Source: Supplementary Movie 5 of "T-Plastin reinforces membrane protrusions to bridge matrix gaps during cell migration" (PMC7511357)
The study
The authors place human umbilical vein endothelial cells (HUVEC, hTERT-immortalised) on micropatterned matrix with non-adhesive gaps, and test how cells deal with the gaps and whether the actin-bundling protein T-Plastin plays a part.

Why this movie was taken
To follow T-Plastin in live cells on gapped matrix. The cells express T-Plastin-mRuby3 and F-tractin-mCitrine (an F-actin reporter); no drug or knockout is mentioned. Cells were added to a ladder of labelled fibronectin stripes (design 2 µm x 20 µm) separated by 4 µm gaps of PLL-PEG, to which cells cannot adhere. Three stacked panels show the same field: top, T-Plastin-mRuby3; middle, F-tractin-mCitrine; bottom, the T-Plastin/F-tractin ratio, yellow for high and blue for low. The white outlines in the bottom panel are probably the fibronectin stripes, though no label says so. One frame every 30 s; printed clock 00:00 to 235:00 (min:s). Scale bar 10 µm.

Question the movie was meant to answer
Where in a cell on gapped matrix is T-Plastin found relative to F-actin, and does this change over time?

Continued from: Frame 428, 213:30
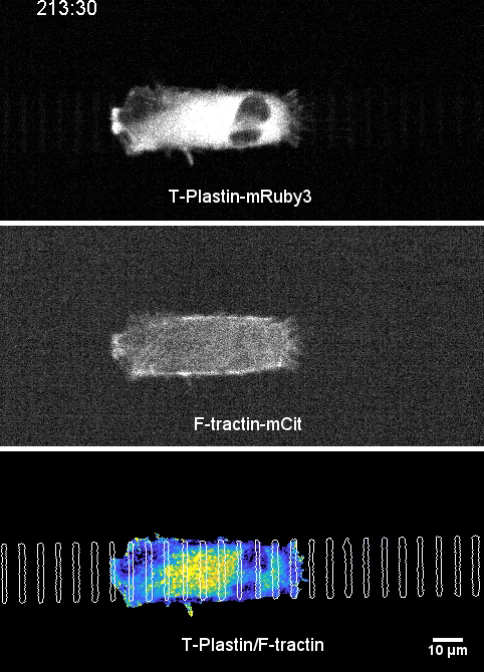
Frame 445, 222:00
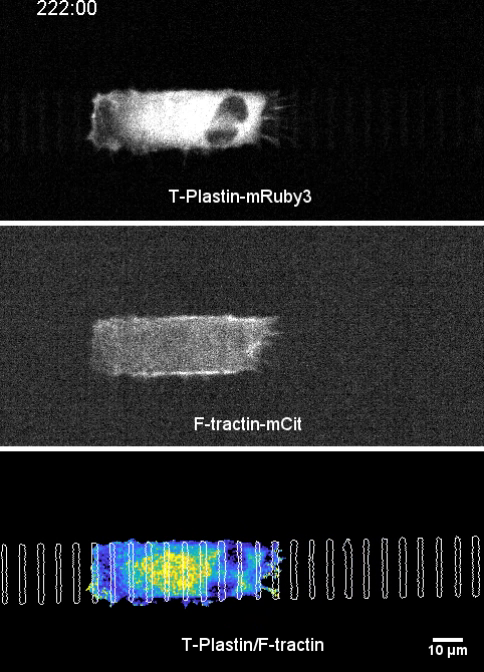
The cell takes another full step, again releasing its rear before its front crosses. The trailing end slips back almost one stripe between 214:00 and 215:30. F-tractin brightens there from 213:30, before and during the slip, consistent with contraction overcoming its adhesions, although retraction itself would also pile actin up. The front meanwhile squares up along its current stripe and stalls until about 219:00. From there one corner extends a point, then a lobe that reaches the next stripe by 220:30, and the other corner catches up by 222:00. Local capture followed by sideways spreading thus remains the usual way across a gap.

The new sheet is thin and T-Plastin-poor inside, but T-Plastin outlines its rim. Soluble protein should fade at a thin margin, so the rim favours actin-bound T-Plastin, although a ruffled, thicker edge could contribute. The ratio is high mainly at one corner; the largest high-ratio region is still the thick body.

The nucleus advances about 7 µm, still cleft. By 222:00 the rear is peeling again, with one corner held and F-tractin concentrated along the retreating edge, so the next release has begun.

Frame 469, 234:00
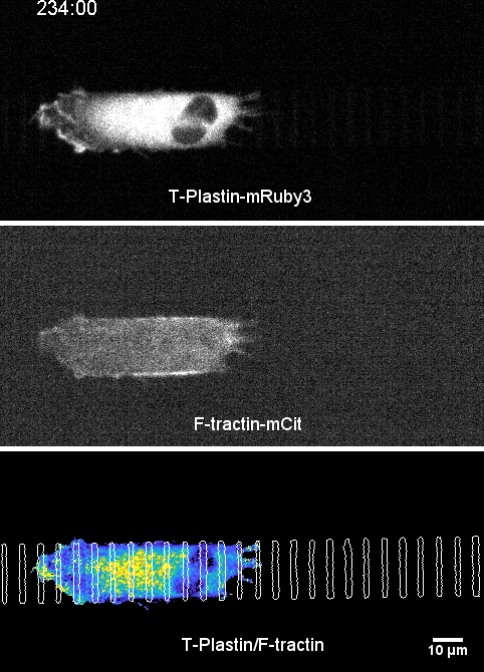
The cell takes another step, but now its front crosses before the last tail attachment gives way. Spikes at both front corners (224:00) give way to a lobe from one corner, which crosses a gap by 226:00 and reaches farther by 230:00, partly off the ladder, where it draws back by 232:00. The opposite corner then catches up, and by 234:00 the front is a wedge whose tip lies almost three stripes beyond its starting position.

The held rear corner releases by 226:00, but at 228:00 a T-Plastin-rich knob pushes back over the abandoned stripe, probably a contraction-driven bleb. The rear then narrows to a single tail that is gone by 234:00, leaving fine strands. The nucleus, still cleft, advances about 11 µm.

T-Plastin outlines the thin sheet and is highest relative to F-tractin at its tip and margins, supporting edge enrichment more strongly than at 206:30 or 213:30. The thick body still has the largest high-ratio area, and the rear knob shows that high ratio does not by itself mark productive crossing.

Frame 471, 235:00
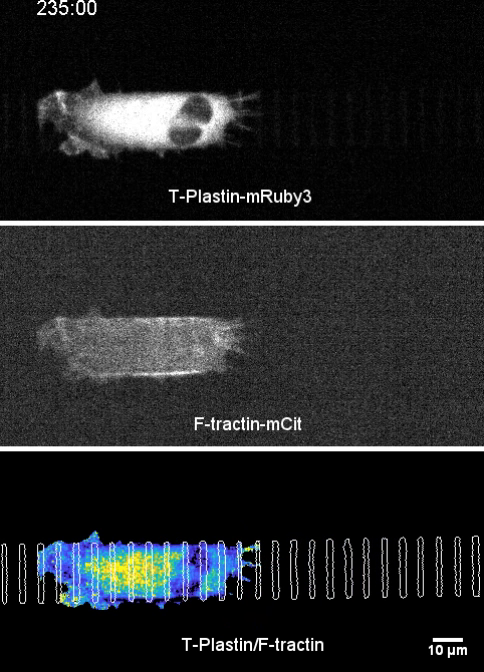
The cell ends the movie still exploring forward: its leading tip collapses, then refills within a minute without losing its foremost stripe. At 234:30 the wedge shrinks to a narrow neck with T-Plastin-bright points lying along that stripe. By 235:00 a thin sheet spans the neck again, covering roughly half the stripe's length. Keeping its place through the collapse suggests the tip has adhesions there.

The lagging front corner bulges forward by about one stripe, slightly off the ladder, as a lobe outlined by T-Plastin with faint F-tractin and a high-ratio rim. Meanwhile the refilled sheet falls to a mostly low-to-moderate ratio. T-Plastin enrichment therefore still moves between young margins within a frame or two, while the thick body keeps the largest high-ratio area, probably partly from soluble protein.

The nucleus and rear barely move, and the rear's fine strands persist, so this burst reshapes the front rather than completing a step.

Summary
The cell crosses non-adhesive gaps by pushing out lobes, spikes or thin sheets. Those that hold on a stripe probably form adhesions, and in the first half of the movie an F-tractin-rich border then builds there. Contraction probably pulls the nucleus forward and detaches the rear, which leaves strands.

Until about 65:30 the cell shortened, blebbed and probed without settled polarity, gaining one lasting stripe at 46:00–60:30. It polarised by 78:30 and completed a step by 87:30. A second step stalled, and the cell reversed by 111:00, its old rear recoiling at about 118:00. It paused until 152:00 inside a rectangular F-tractin frame. After 170:30 it surged from the opposite end, reversing again; its footprint grew by about a quarter within four minutes, and it then stretched to about 62 µm and stepped persistently until 235:00. Crossings often began at one corner or point and then spread sideways along the stripe. Front capture and rear release alternated in variable order. In both reversals, protrusion preceded nuclear movement, by a minute or two.

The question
The movie answers partly. T-Plastin's distribution relative to F-actin clearly changes. The ratio is often high in young lobes over gaps (46:00, 87:30, 159:00, 172:30) and falls as F-tractin borders the captured stripe (60:30, 165:30). It switches ends when polarity reverses (111:00, 172:30). Later, T-Plastin outlines thin sheets and spikes (177:30, 222:00, 234:00), favouring actin-bound protein there. But enrichment is not exclusive to successful crossings: some tips are only moderate (206:30, 213:30), some high-ratio lobes fail (98:00–101:00, 184:00–186:00), and the thick body often has the largest high-ratio area (194:00, 235:00). In the paper's movie on gap-free collagen, T-Plastin is likewise enriched at young edges and in the thick body, so neither pattern is specific to gaps. Without a soluble volume marker, bundling cannot be separated from cytoplasmic filling. Necessity is untested here; a T-Plastin knockout cell in another of the paper's movies still spreads across many 4 µm gaps, so T-Plastin is not strictly required at this width, though one cell cannot show whether crossing is less efficient.

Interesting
First, the compact, reversing cell (87:30, 152:00) becomes elongated, with thin leading sheets (194:00, 235:00), after the F-tractin border at the end that will lead fades between about 150:00 and 168:00. Falling contractility might permit this switch. The change in behaviour is clear but the cause is uncertain; bleaching is an unlikely cause, since the cell's total F-tractin signal does not fall over this period. Imaging myosin light chain, or locally inhibiting ROCK, would test it.

Second, crossings often start at one point and spread along the stripe, so a single early adhesion may seed the rest. I am confident of the pattern and moderately confident of the mechanism. Paxillin imaging, or stripes with fibronectin interrupted along their length, would test it.

Third, the T-Plastin-excluding compartments appear as two at 00:00, one at 152:00, and two nearly separate lobes at 235:00. This could be one nucleus reversibly indented by actin bundles, or two overlapping nuclei; I am unsure which. H2B and lamin labels in three dimensions would distinguish these, and cutting nearby bundles by laser would test indentation.

